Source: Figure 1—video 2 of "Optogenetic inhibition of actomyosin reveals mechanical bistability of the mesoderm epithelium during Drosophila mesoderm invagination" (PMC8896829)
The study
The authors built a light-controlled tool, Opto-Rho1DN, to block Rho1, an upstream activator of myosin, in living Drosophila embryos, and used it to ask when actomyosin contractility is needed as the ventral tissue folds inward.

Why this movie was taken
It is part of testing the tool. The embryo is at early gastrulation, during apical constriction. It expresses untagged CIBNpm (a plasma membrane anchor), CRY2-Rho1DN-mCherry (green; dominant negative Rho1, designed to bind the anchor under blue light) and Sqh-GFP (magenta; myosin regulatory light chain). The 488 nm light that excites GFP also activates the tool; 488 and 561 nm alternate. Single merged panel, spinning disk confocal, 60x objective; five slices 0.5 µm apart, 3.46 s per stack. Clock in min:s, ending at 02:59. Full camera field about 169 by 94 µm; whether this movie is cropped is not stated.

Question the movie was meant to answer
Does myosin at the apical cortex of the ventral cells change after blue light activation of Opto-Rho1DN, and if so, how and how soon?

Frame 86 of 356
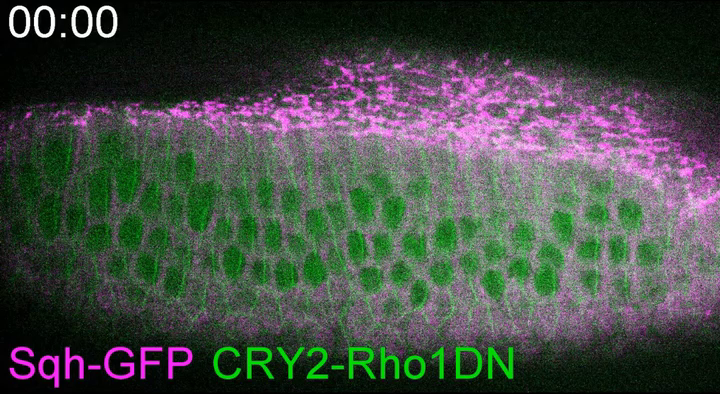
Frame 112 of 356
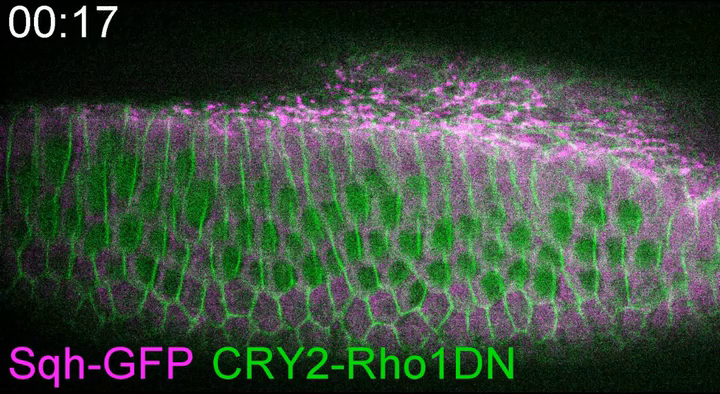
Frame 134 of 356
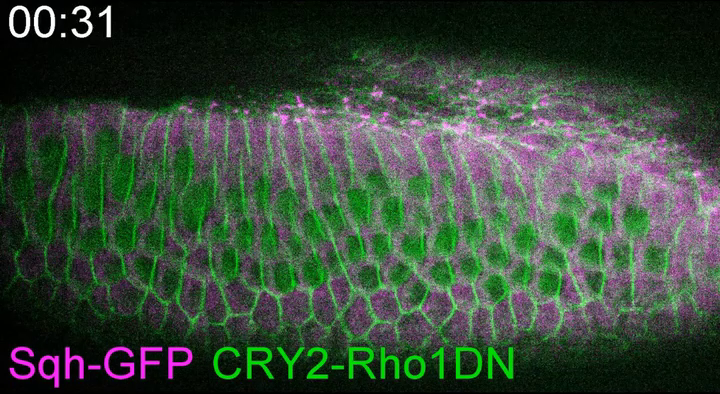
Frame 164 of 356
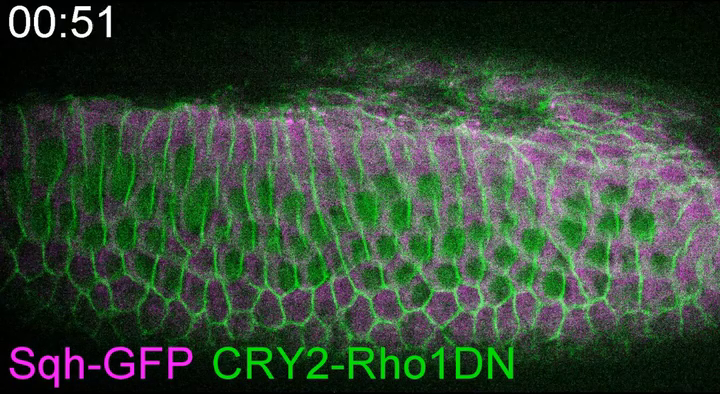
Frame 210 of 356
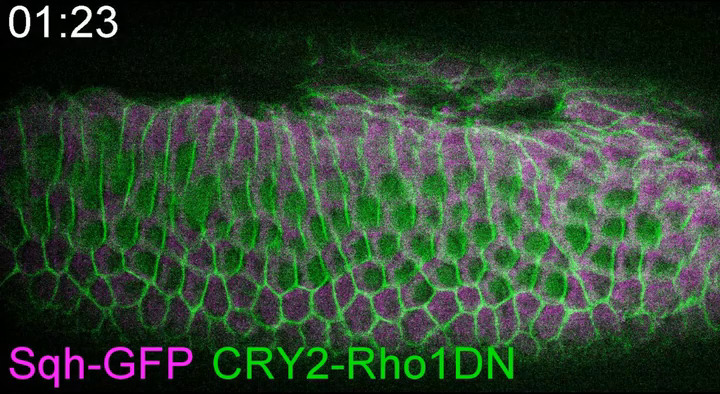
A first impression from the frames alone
Shortening turns to stretch while many myosin clusters remain. Seen: Sqh-GFP thins from about 10 s, yet the apices keep drawing together until about 17 s. They reverse near 20 s, when many clusters are still present but the strands between them have broken. Inference: tension may depend on whether clusters stay connected across cells, so it could fail abruptly at a connectivity threshold rather than falling in proportion to myosin amount. Alternatives are proportional loss with a viscous delay, or unseen loss of actin crosslinking or formin activity downstream of Rho1.

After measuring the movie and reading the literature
Tissue stretches before most myosin is gone
In one fly embryo whose contraction was switched off by light, the folding surface kept shrinking for about 16 seconds and then stretched while about three quarters of its clustered motor-protein signal remained, and the movie cannot tell whether the pull faded gradually or dropped suddenly.

The tests that would decide the mechanism could not be made: there is no tension measurement, actin channel, raw stack or second embryo at this speed. The fits I could run give a split verdict, so the cause is open.

The kinematics are sound within one embryo. As blue light recruits the inhibitor, ventral apices keep shortening, then stretch. In the oblique band, flow that recovers imposed test stretches gives vertical (mainly mediolateral) strain of -1.6% per stack at 5 s, near zero at 15-16 s and about +1.9% at 26 s; block matching agrees in sign. All 5 of 5 strips reverse, between 12 and 25 s. The band crosses at 16.2 s with 77% of clustered myosin left, and 118 of 140 clusters remain at 17.3 s. Cytoplasmic signal is nearly flat then, so bleaching is not the cause. The lower flank flips from stretch to shortening, as expected of recoil. Magnitudes are projected, not true 3D strain.

Two details of the observation fail. Shortening already slows at 9-12 s. Loss of strands before reversal is partial, without clear collapse.

The simplest account is force balance: myosin-proportional tension against an elastic load. For the whole band it works (r2 0.98 early; model R2 0.84, balance at 66-70% of myosin). But it does not win everywhere. A sudden drop in tension fits better in 4 of 5 strips, by 2.5-6.1 AICc units, and worse in 1 of 5; the middle strip jumps in one stack at 17.3 s. A steep ramp, centred at 18.5 s, fits the band best (R2 0.90). Abruptness therefore remains possible. Connectivity of visible clusters as its cause fares worse: it predicts strain less well than myosin amount in 4 of 5 strips and better in 1 of 5. Strips also reverse at 54-87% of local myosin, and the one losing myosin first reverses last, which suits mechanical coupling but weakens any local rule, including proportionality.

Actin loss is a live rival: the paper shows apical F-actin gone by 1.2 min, its first time point. Lateral myosin is gone within 20 s.

The nearest paper is the source itself. It reports immediate relaxation, myosin loss within 60 s and elastic flanks, sampled over tens of seconds to minutes. OCRL recruitment also reversed furrowing. What is new is a short lag and its myosin level in one embryo; neither other movie can repeat it. Raw stacks of the eight Fig 1f embryos, with an actin marker, would decide whether tension fades or fails.

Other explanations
1. Abrupt tension drop of unknown cause, about 20%. For: 4 of 5 strips favour a step; steepest change near 17 s in the whole band and 2 of 5 strips. Against: 1 of 5 strips and the whole band do not favour it; shortening slows from 9-12 s.
2. Abrupt drop caused by myosin network disconnection (the first reader's idea), about 10%. For: in 1 of 5 strips (x 460-540) low-threshold connectivity predicts strain better than amount, by 4 to 12 AICc units. Against: in 4 of 5 strips and the whole band every connectivity measure tried predicts worse than amount, by 0.1 to 36 units (15 and 20 grey-level thresholds closest to a tie in some strips). Visible myosin links need not be load-bearing actin links, so this is not a full test.
3. Loss of F-actin, crosslinking or adhesion downstream of Rho1, about 12% as main cause. For: apical F-actin gone by 1.2 min. Limit: that is the paper's first time point; untested at 16 s.
4. Lateral myosin lost first, about 3%. For: gone within 20 s, before apical. Not measurable here.
5. Tilt or focus change in an oblique 2 micrometre stack, about 5%. Gradient fits remove uniform drift; two channels and two methods agree on the reversal and the lower flank flips oppositely, but true 3D strain is unmeasured.
6. Bleaching or saturation: not the cause.

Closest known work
NEAREST, opened: PMC8896829 (source). Same tool and embryo; reports immediate relaxation and elastic flanks. Left as new: only the short lag, the 16 s reversal at 77% of clustered myosin, in one embryo.
PMC4683098 (Guglielmi 2015, opened): light-recruited OCRL reverses invagination, patches of constricted and relaxed cells, frames at 2.5 and 5 min; no strain-myosin relation in the passages read.
PMC5440693 (opened): ventral apical meshwork is interconnected between cells and oriented by constraint; no acute inhibition or threshold in the passages read.
PMC9081377 (opened): repeats immediate relaxation; tissue recoil decays over tens of seconds, similar to my fitted 16 s.
Abstracts only: PMC9119625, theory of connectivity percolation in actin networks; PMC5309899 and PMC8654997, optogenetic lowering of contractility in cells. Tried, not available: PMC2854382, PMC4699402, so prior work on network connectivity is under-searched.

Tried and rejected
Smooth proportional loss as a settled answer: withdrawn, because 4 of 5 strips favour a step. Over the first 10 intervals only, AICc favours a step in 2 of 5 strips and proportional loss in 3 of 5 and the whole band. By channel on the whole band, green favours proportional (3.9), magenta a step (2.3). Fixed local myosin threshold: crossings spread 0.54-0.87. Bleaching or saturation. Upper flank strain too noisy. Strip x 200-300 is thin and noisy (R2 0.28-0.42 for all models). AICc treats stacks as independent and the proportional model here includes no lag, so differences of 2-6 are weak. A check returned nothing; rerun in part as checks, flow-radius check not done.

